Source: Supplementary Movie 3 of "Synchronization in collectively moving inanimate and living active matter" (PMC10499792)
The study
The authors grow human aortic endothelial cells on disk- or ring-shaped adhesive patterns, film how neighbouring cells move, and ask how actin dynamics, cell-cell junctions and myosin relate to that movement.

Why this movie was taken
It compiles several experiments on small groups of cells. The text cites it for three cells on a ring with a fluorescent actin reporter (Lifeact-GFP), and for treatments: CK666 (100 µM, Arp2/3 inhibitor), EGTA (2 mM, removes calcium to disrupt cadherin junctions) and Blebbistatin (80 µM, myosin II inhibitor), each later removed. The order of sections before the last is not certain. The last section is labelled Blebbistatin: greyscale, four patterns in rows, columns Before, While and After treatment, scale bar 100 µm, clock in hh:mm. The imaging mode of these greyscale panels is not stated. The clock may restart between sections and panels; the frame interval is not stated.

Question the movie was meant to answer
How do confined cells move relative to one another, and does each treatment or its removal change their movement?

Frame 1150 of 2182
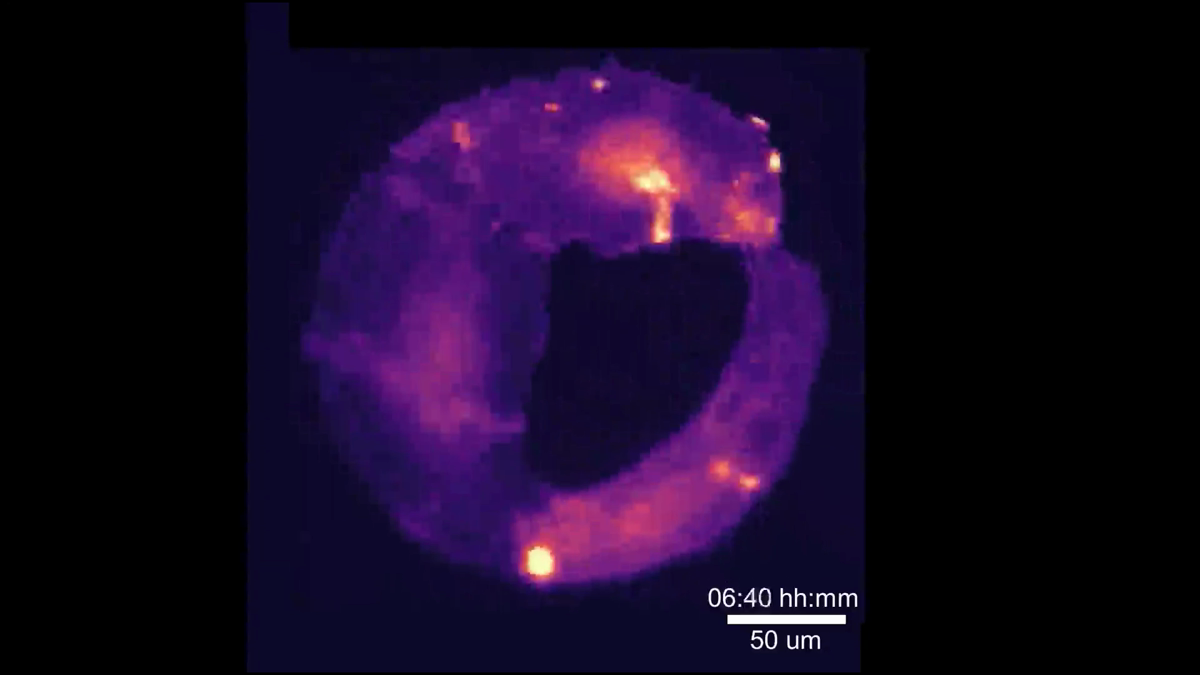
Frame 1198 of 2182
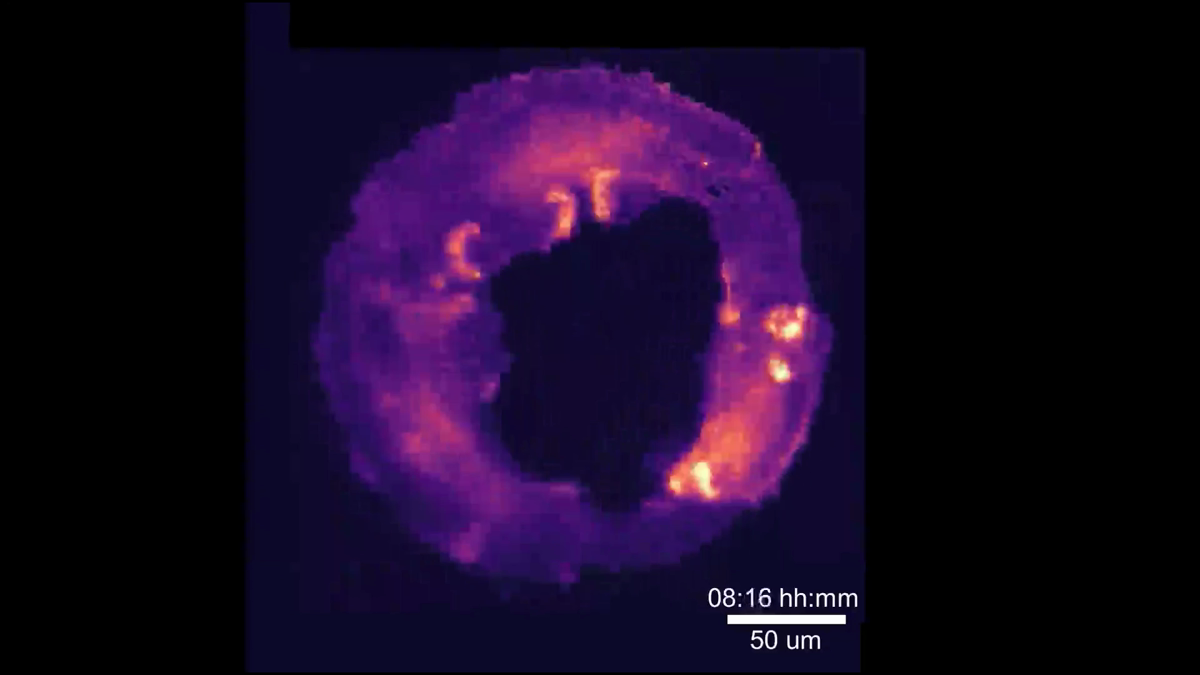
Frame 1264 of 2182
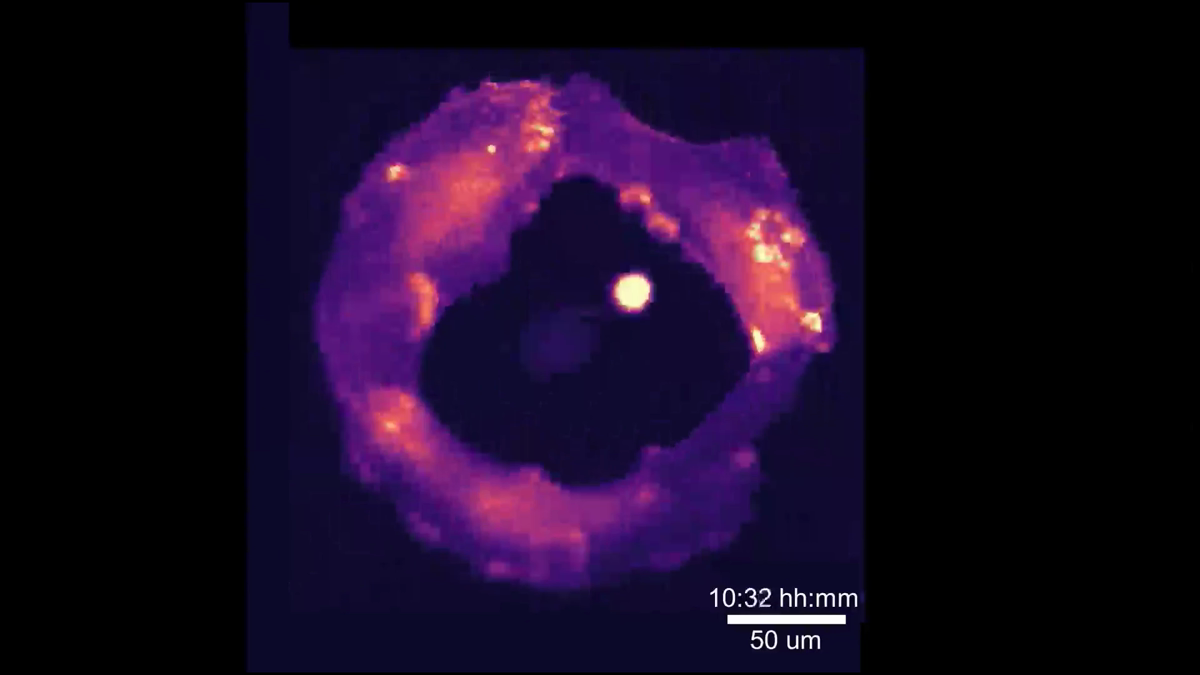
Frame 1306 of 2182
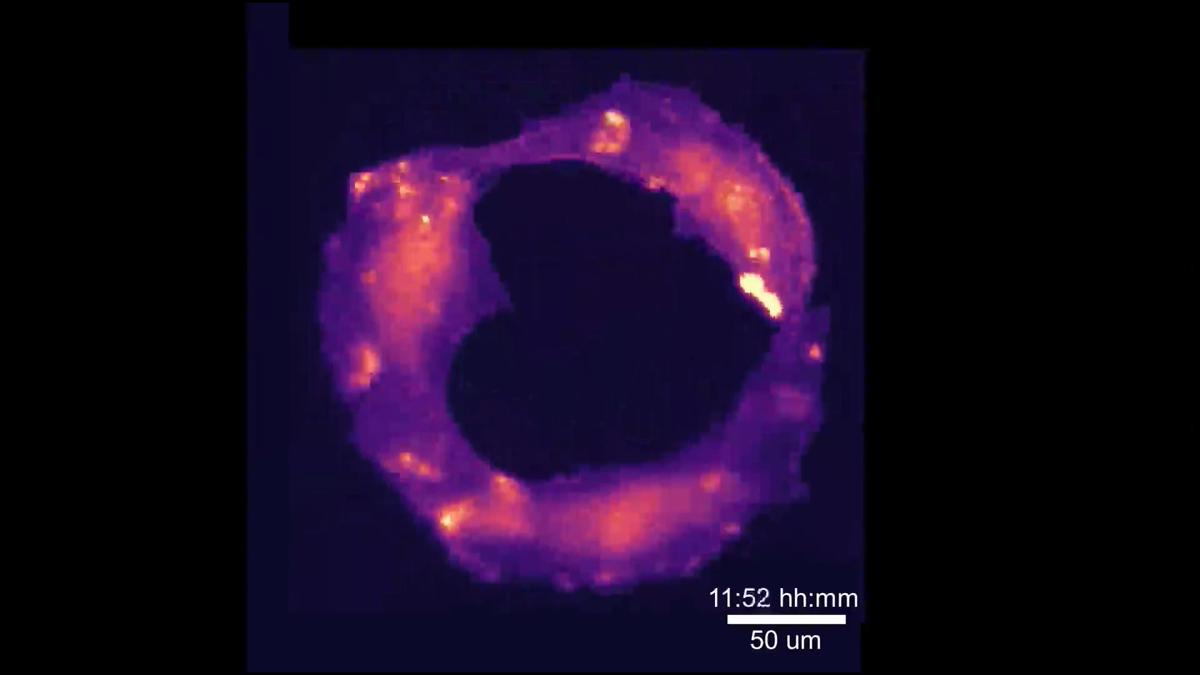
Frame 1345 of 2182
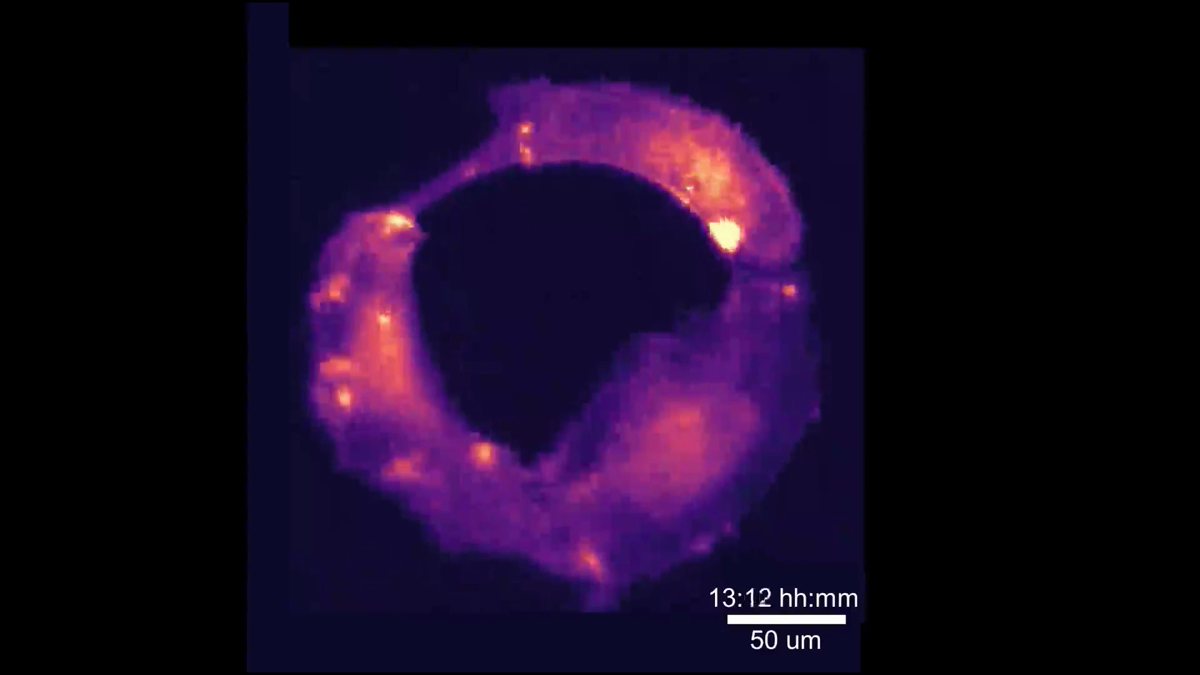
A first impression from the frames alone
Comb-like actin spikes at a leader's rear resemble polarised junctional fingers. Seen: at 08:08, 09:12 and 10:32 the leader's rear ends in a ragged comb of short bright spikes pointing into a smooth, actin-poor follower front. The contact is asymmetric, with actin enriched on the leader's side. Established: in other collectively migrating endothelial cells, cadherin-containing fingers project from the leader's rear and are engulfed by the follower, passing on direction. Inference: the same structures could keep the three-cell train aligned here and later become the long strands. Retraction fibres are the main alternative.

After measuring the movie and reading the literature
Spiky cell rears in rotating endothelial trains
In two rings of endothelial cells chasing each other, the back of one cell at times ends in a comb of actin spikes facing the next cell, but a cell filmed alone makes a similar comb, so the movie cannot show that the spikes are special junctions passing on direction.

Endothelial cells on a ring can circle as a train. The first reader saw a comb of actin spikes where one cell's rear meets the next cell's front, and suggested the polarised cadherin fingers known from other endothelial sheets. What would decide this, a cadherin channel and EGTA on actin-labelled rings, is not in these movies.

The geometry is right: the ring turns counter-clockwise from about frame 1100, so the top cell's right end is its rear. Leader-side actin exceeds follower-side in 30 of 31 frames there (median 1.47) and 31 of 31 at a second contact (median 2.26); the edge was placed on the rise, so only the ratio informs. By eye each cell has a bright rear and dim front, with waves adding to it. The comb is clear at one of three contacts and intermittent: 1185, 1193, 1217-1225, 1261-1265, but not 1237-1253. At 1185-1189 part of it faces bare ring.

An earlier ring holds one very bright cell among dim ones, so its spikes can be assigned. Its rear shows combs toward the follower, by eye through about an hour of contact. Detected spikes rose from 0.46 per frame near onset to 1.25 and 1.07, then fell to 0.45. Gaps beside spikes were bare in 68 of 126 and over cell in 58 of 126, with over-cell gaps the majority after frame 421. Outward spikes did not outnumber notches (35 frames against 33). Two cruder counts showed no rear excess over the front, but misplaced the front edge. Rear polarity in the rings thus rests on the eye.

A useful control is one cell alone on a line in Movie 2. While moving left it has a similar comb on its retracting edge; over the section there were 0.88 peaks per frame on the right and 0.13 on the left, an average that includes some backward movement. In this one cell, no neighbour was needed. I favour rear retraction fibres for most spikes, at 0.55, because the over-cell gaps argue against a confident verdict; some spikes may be junctional.

The spikes do not seem to become the later strand: in the one case followed, it is the follower's front narrowing from about 22 to 10 um.

I found no mention or plot of rear spikes in the parts of the source paper read or its Fig. 1. Fingers extending from leader into follower and guiding it are established. This is either a sighting of that structure or an ordinary trailing edge, in a closed ring, and scores low. Next: VE-cadherin with Lifeact on mosaic rings, with isolated cells as control.

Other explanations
1) Engulfed cadherin fingers (asymmetric adherens junctions). For: right cell type, position and direction by eye; 58 of 126 gaps over cell; known in collectively migrating endothelium. Against: no cadherin channel; a comb without a neighbour in 1 of 1 measured single cell; 68 of 126 gaps bare; polarity count null (35 vs 33). All or most spikes: 0.25; at least some: 0.45 (may coexist with fibres). 2) Actin waves reaching the rear. For: waves beside the rear at 1209, 1229, 1241-1245. Against: they make arcs and patches. Much of the brightness: 0.7; the spikes: 0.05. 3) Compression or scaling artefact. For: blocks of about 5 px. Against: combs recur in two rings and a single cell in another file. 0.05. 4) Spikes becoming the later long strand. Against: from 1269 to 1349 the strand is the follower's front narrowing from about 22 to 10 um, smooth and continuous with the follower (one strand). 0.1.

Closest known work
PMC13404086 (opened, passages) is nearest: tubular VE-cadherin junctions, 'asymmetric AJs or cadherin fingers', extend from leader into follower endothelial cells, are engulfed, and guide followers (citing Hayer 2016). Same: cell type, position, direction. Differs: VE-cadherin and electron microscopy, not closed rings. PMC8110786 (opened, passages): leader-rear pulling makes asymmetric junctions that precede direction change; PACSIN2 focus, no rings. PMC6159904 (Hayer 2016; tried, not available): original engulfed-finger paper, known here only through citations. PMC4947187, PMC6119192, PMC5738342: search openings only. Left as new: only spiky rears in closed rings of endothelial cells, of unproven identity.

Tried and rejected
Front-versus-rear spike count on the bright cell by mask: gave no rear excess (rear contact 1.9-2.9 per frame, front contact 2.0-3.2); edge roughness likewise gave no rear excess (rear 1.05-2.41, front 1.50-2.96 outward peaks per 100 px). Both placed the edge wrongly inside the cell, mostly at the front, so I do not use them, but rear specificity in the rings is therefore undemonstrated by count. The outer-threshold count follows the rear better but misses faint spikes; its polarity test was null (35 vs 33). The strand inference was checked and not supported. The gap fraction in a check was ignored: it includes pixels off the ring. Some early Movie 2 frames in a check are title card; the eye check at 635-675 supports the result for that interval only.

